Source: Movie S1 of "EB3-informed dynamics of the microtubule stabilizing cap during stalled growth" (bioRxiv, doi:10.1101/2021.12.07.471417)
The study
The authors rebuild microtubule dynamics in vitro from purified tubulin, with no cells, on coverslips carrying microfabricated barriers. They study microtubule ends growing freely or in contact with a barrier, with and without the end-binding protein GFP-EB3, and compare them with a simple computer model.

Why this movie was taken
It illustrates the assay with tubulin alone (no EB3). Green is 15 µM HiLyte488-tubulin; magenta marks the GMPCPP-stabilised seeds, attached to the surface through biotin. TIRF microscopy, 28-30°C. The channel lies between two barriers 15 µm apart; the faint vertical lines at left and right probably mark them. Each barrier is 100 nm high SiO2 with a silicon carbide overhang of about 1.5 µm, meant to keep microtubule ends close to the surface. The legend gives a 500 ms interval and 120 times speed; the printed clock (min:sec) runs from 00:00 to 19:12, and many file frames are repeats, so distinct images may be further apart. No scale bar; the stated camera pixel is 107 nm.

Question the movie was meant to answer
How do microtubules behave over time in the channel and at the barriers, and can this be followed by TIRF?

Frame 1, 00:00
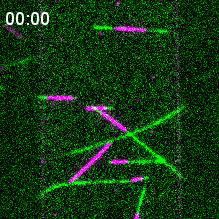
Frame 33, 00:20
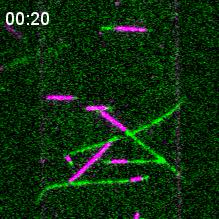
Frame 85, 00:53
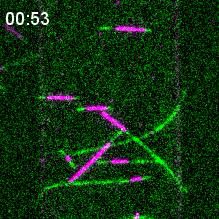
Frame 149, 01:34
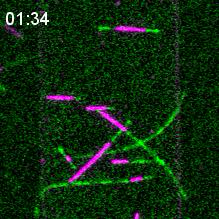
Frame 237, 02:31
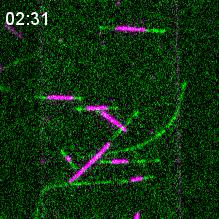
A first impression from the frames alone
A stub too close to the barrier repeatedly fails without bending. The barrier-facing stub grows to roughly 1.3 µm at most and vanishes about ten times in 19 min, more often than other fast ends in the field. It never visibly bends along the barrier as longer extensions do. Established mechanics: buckling force rises steeply as length falls. Inference: a short stub cannot buckle away, so growth stalls and the cap is lost. This predicts a critical seed-to-barrier distance separating repeated collapse from bending escape.

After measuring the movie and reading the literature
Short microtubule stub repeatedly stalls and collapses at wall
A microtubule end growing from a seed about 1.4 µm from a wall reached it in all eight clearly visible cycles, stopped for 23-67 s without bending and then shrank, which is the stall-then-collapse behaviour the paper was built to study; whether being so close matters is untested here.

What this movie cannot test comes first: whether a critical seed-to-barrier distance exists. That needs longer ends meeting the wall at the same angle. The one candidate, a near-perpendicular end at 3-4 µm, clearly touched the wall in only one of four complete cycles, and the ends that bend are mostly oblique. My earlier use of that end as counter-evidence is withdrawn.

The behaviour itself is real. A microtubule end whose seed lies about 1.4 µm from the left wall grew and vanished ten times in 19 minutes, more often than any other end tracked. It stops where a neighbour later lies along the wall, so the stop is read as wall contact. In the eight usable cycles it arrived every time (8 of 8), stayed 23-67 s, then shrank to the seed. Changing the contact position or leaving each cycle out of the template keeps 8 of 8, with a median contact of 42-53 s. No collapse fell in the 256-328 s of growth before contact, against eight in 351-423 s of contact (p 0.005 to 0.023, not corrected for the age of the end). On average it stays straight and the seed does not recoil.

So the first half of the interpretation, stall then catastrophe, fits. Loss of the cap is not visible in this movie. In the EB3 movie a similar near-wall end had its comet reach the stop position and weaken before collapse in 6 of 7 cycles; the seventh failed early, before contact.

Several measurements cut against a special fragility. Contact at both near-wall ends lasted somewhat longer, not shorter, than the published medians (30.8 s without EB3, 13.0 s at 20 nM). With two ends and my own contact definition this is not a finding. Cutting the other way, short free ends collapsed only occasionally (three ends, once each), so spontaneous failure does not explain the stub. The simplest account of its frequency is that its trip to the wall is short.

The source paper is about exactly this. It defines stalling by the buckling force, chose narrow channels so that ends stall, and plots 131 contact durations without EB3; Fig 1D shows this field and Fig S1 shows comet loss at a wall. A barrier study plots outcome against contact angle, and a review states the length dependence of buckling force. I found no plot against distance. One seed cannot supply it.

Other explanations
1) A critical seed-to-barrier distance separates collapse from bending. Untested. It needs longer ends meeting the wall at the same angle. The only candidate, the top right end (3.2-4.1 µm), clearly reached the wall in 1 of 4 complete cycles (about 260-300 s; straight, then collapsed); in 1 it stopped short at x about 175, and in 2 the signal beyond the line is too weak or overlapped to say. So it neither supports nor refutes. The ends that bend are longer but mostly oblique, so angle and length are confounded. A buckling estimate with a literature stiffness (about 2e-23 N m2, assumed) and a 3-4 pN push puts the threshold near 7-10 µm. That short ends do not buckle is textbook and likely contributes; a sharp distance set in this field: about 8%.
2) Spontaneous collapse of young ends. For: three free ends each collapsed once at about 1.2-1.8 µm, 69-95 s into the movie, and one S2 cycle collapsed before contact. Against: 8 of 8 stub collapses follow arrival. The refuter 'short free stubs collapse as often' is not met. About 5%.
3) Artefact of dim signal under the overhang or of display. The part outside the overhang also disappears and regrows from the seed. Below 2%.
4) Slow minus end. Pre-contact speed 0.7-2.2 µm/min fits the published 1.7 ± 0.7, and the opposite end grows far slower. Below 3%.

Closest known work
Nearest: the source preprint 10.1101/2021.12.07.471417 (opened): same assay, same stall-then-catastrophe event, pooled over seeds.
PMC6035287 (passages opened), 15 µm barrier channels: classifies sliding, stalling and buckling from varying angles and distances, and plots outcome against contact angle. Same behaviour; no plot by free length in the passages read.
PMC5079405 (passages opened), review: critical buckling force falls with the square of length; pushing force about 3-4 pN. This is the mechanical half of the reader's inference.
Janson et al. 2003 was not found in the open corpus and not opened; its stall durations are seen only as replotted in Fig 7B.
Left as new: only the dependence of outcome or contact time on distance at fixed angle, which this movie cannot test.

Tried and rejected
Withdrawn from my first version: that the top right end stalled at the wall in all 4 cycles. Rechecked, clear contact is 1 of 4, so it is no longer used against the critical-distance idea. A first S2 comet reading locked onto the scatter line at x=151; subtracting neighbouring strips fixed it. Seed recoil: none. Lateral bow: none in averages. Repeated frames: none among kept frames. A threshold on the far half of the stub gave contacts of about 30-80 s because it starts early; the edge fit is used. The automatic tracker loses tips where microtubules cross or bend, so those stall times are not used.

